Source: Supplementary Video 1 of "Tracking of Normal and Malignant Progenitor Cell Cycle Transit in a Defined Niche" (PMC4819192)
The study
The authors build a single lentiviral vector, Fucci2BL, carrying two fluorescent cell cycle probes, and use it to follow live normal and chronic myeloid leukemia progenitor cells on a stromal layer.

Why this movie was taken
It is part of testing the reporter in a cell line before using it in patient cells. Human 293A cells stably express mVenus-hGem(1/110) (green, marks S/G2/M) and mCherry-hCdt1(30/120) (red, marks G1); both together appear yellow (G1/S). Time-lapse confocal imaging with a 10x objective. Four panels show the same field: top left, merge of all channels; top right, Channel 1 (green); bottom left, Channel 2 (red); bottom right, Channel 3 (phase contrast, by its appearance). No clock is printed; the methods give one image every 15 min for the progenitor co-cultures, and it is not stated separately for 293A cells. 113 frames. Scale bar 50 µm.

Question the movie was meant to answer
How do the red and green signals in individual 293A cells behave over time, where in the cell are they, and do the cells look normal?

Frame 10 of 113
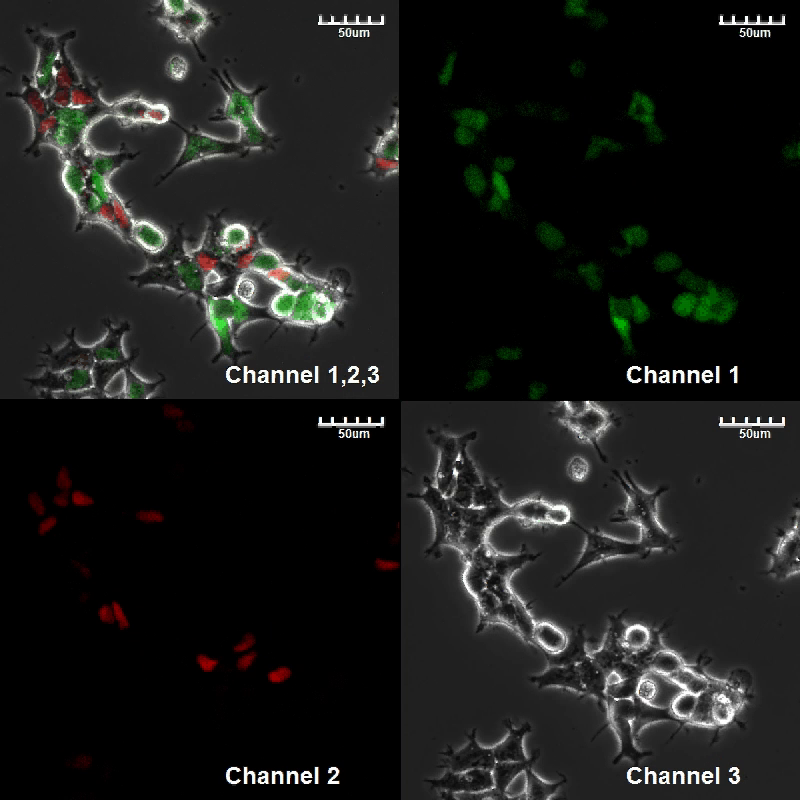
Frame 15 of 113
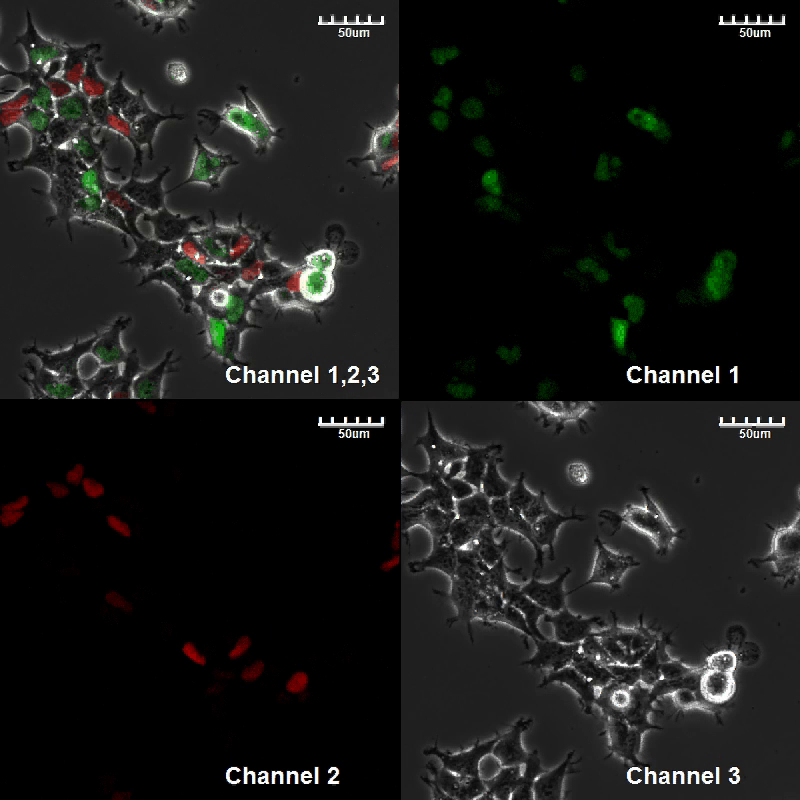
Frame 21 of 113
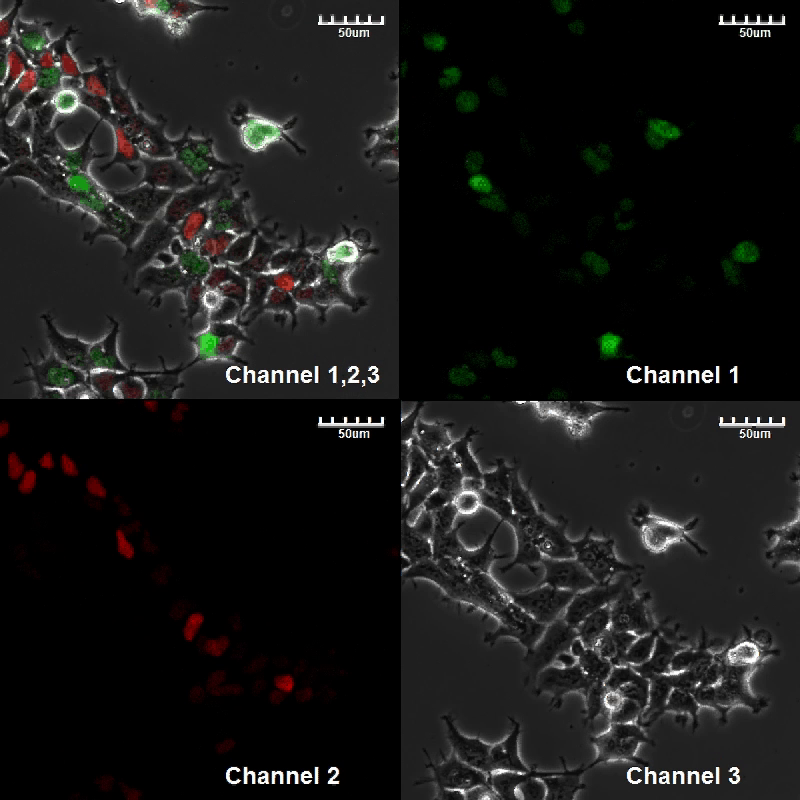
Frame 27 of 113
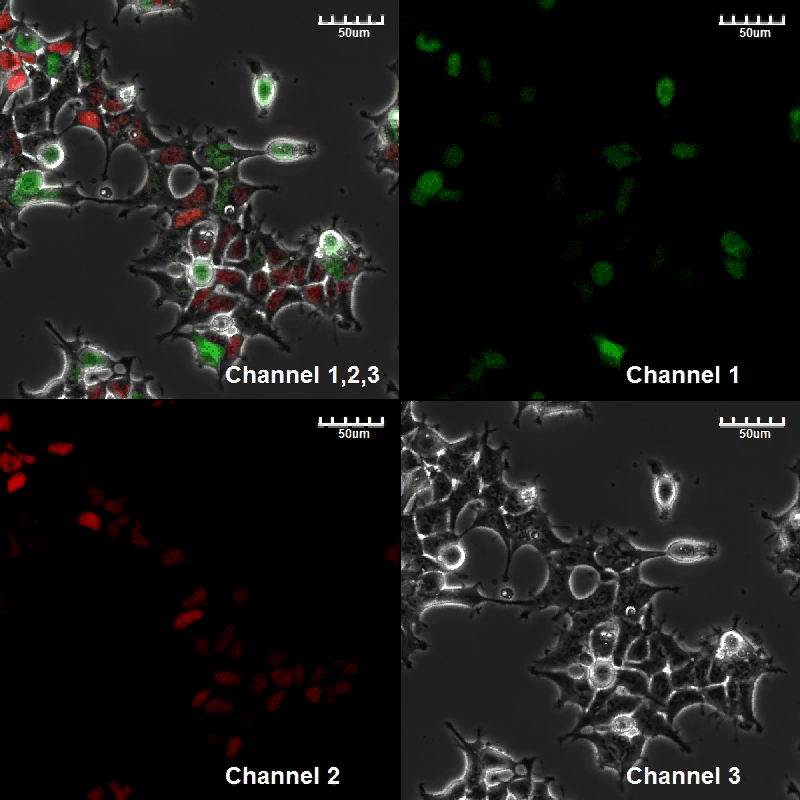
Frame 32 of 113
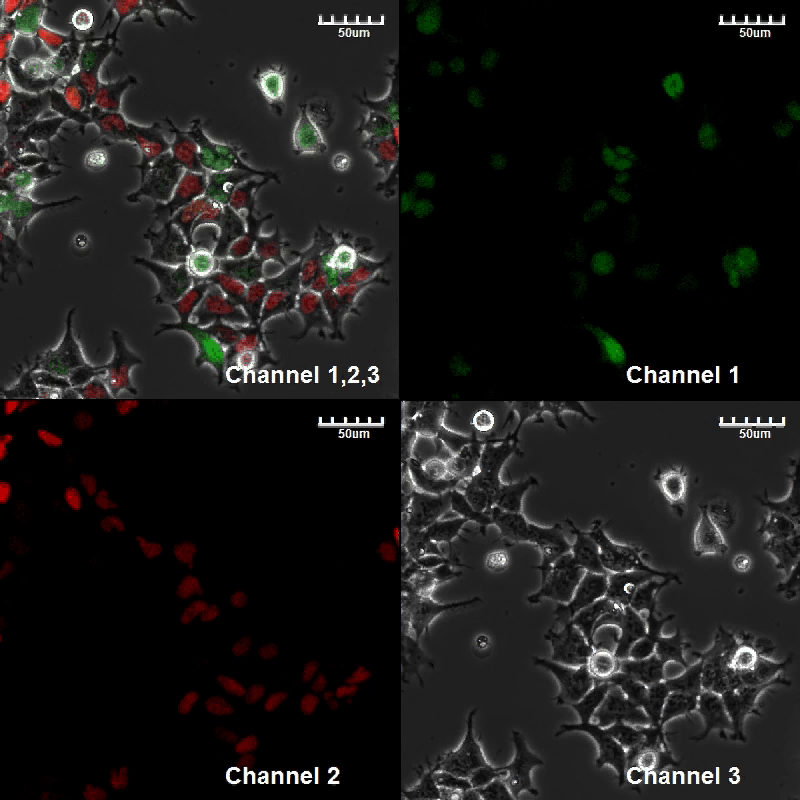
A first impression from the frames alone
One cell keeps the brightest geminin signal in the field for about the whole movie without mitosis. Seen: the cell spreads, stretches and later becomes broad and rounded in outline, with signal reaching into the cell body, but its mVenus-hGem never drops while its neighbours divide. Known: normal cells lose this reporter at division, and 293 lines carry adenovirus E1 genes that compromise p53 and Rb. Inference: a lasting S/G2 arrest, or endoreplication with APC/C held off, is possible. In other cells p53-driven G2 exit involves early APC/C activation and geminin loss, which this cell does not show. Alternatives are extreme reporter expression that APC/C cannot clear, or an unseen replacement of one bright cell by another.

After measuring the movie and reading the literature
One cell stays bright green without visibly dividing
In one movie, one human 293A cell keeps a steady, very strong "S/G2/M" green signal with no detected red for about 28 hours, longer than the paper's typical whole cell cycle, but the movie cannot say whether the cell is truly arrested or carries a faulty reporter.

The claim kept is narrow: 1 cell in 1 movie stays green for the whole movie, and no division is seen in the 17 h when it can be judged. The tests needed to call this arrest (DNA content, cyclin B1, damage marks, vector state) cannot be run on a movie.

In a dividing Fucci cell, green mVenus-geminin builds through S and G2 and vanishes at the end of mitosis; red Cdt1 then marks G1. This cell does neither. It is followed through all 113 frames, is the brightest green object in 108, and its integrated green is flat: 46.9, 47.4, 46.7 and 48.4 thousand units in successive epochs from frame 12 to 80. No red of its own was detected; a small rise near frame 45 comes from a red nucleus beside it. One touching neighbour is the control: it rounds up and loses its green within three frames.

Fig. 2b shows this very field and its hour marks fit 15 min per frame. The green lasts about 28 h, against published medians of 11.13 h for S/G2/M and about 20.8 h for the summed phases.

Against a strong reading: in frames 1-11 it overlaps other green cells, and in 81-103 most of it lies outside the field. Loss of a normal reporter is excluded there, because the visible part stays bright, but a division by a cell whose reporter cannot be cleared is not. The late rounded look is partly cropping. Automatic linking of 25 green peaks from frame 12 left this 1 at the end, but with too many linking errors to give a rate.

A lasting S/G2-like state is the best single reading (about 45%), only just ahead of a faulty or overloaded reporter (about 40%). Brightness is far outside the usual range and there is some cytoplasmic spill, though within the spread of other bright cells; a cell-filling green cell also appears in Supplementary Fig. 2a. Endoreplication has little support: green neither climbs nor oscillates, and area rises only 15-20%. The p53/E1 argument is untested inference.

A second, rounded and poorly attached cell also stays green for much of the movie while dimming. There is no second 293A movie.

The paper displays the cell unmarked and the passages read do not discuss it. Geminin-green arrest is well known, most closely after etoposide with the same probes (PMC3277280), and after irradiation or doxorubicin. What is left is one undrugged example, useful mainly as a reminder that green does not always mean a cycling cell.

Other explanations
1. Reporter fault or overload: mVenus-hGem that APC/C cannot clear, with little or no mCherry (mVenus lies upstream of T2A). About 40%. For: outlier brightness; signal in cytoplasm and processes (28% outside the half-maximum core against 22% for bright others; ring 0.15 against 0.08); a Fucci2BL cell filled to its edges with green in Supplementary Fig. 2a; one long interphase with a division hidden in 81-103 fits the frames. Against: 28% is within the others' 95th percentile (51%); it needs two faults, stable green and missing red; 17 h without division is seen.
2. Endoreplication with APC/C held off: about 5%. For: half-maximum area rises about 15-20%. Against: flat integrated mVenus, no oscillation, no doubling.
3. Slow but normal S/G2: about 5%; 28 h is far beyond the medians, but n=10 does not exclude a tail.
4. Replacement by another bright cell: about 3%; only open where the cell is cropped (81-103) or crowded (1-11).
5. Dead or autofluorescent object: about 2%; it changes shape and extends processes to at least frame 56.
Saturation and repeated frames do not explain it.

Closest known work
Nearest: PMC3277280 (opened, passages): HeLa/Fucci2 cells given etoposide halt at the G2 checkpoint with bright mVenus-hGem nuclei and lose red cells. Same probe and readout; there a drug, a population and DNA content; here no drug, 293A, one cell and no DNA content. What is left as new is only that it appears without a drug in one cell.
PMC4202296 (opened, passages): HeLa-Fucci green phase under 15 h unirradiated, longer after irradiation.
PMC4977570 (opened, passages): doxorubicin-senescent fibroblasts stay mAG-hGeminin positive.
PMC3344859 (opened, passages): Cdc7 depletion prolongs G2 in p53-negative cells.
PMC5177773 (abstract only): Fucci in paclitaxel-induced endoreplicating giant cells.
PMC3083515 (abstract only): endogenous geminin escapes degradation in G1 of mouse pluripotent cells, so geminin presence need not mean S/G2.
No spontaneous 28 h geminin-high 293A cell was found; the search covers titles and abstracts only.

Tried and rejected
Saturation and repeated frames as causes. Own red near frames 45-49: adjacent red nucleus. The fall in integrated signal at 81-103 as biology: clipping. A cytoplasm-only reporter: spill is only modestly above other bright cells. Automatic survival of all green cells as a denominator: 1 of 25 tracks reached the end, but linking errors make it unusable as a rate. Automatic tracks of the lone round cell failed near the scale bar and again when it entered the crowd after about frame 103, so its persistence rests on viewed frames.

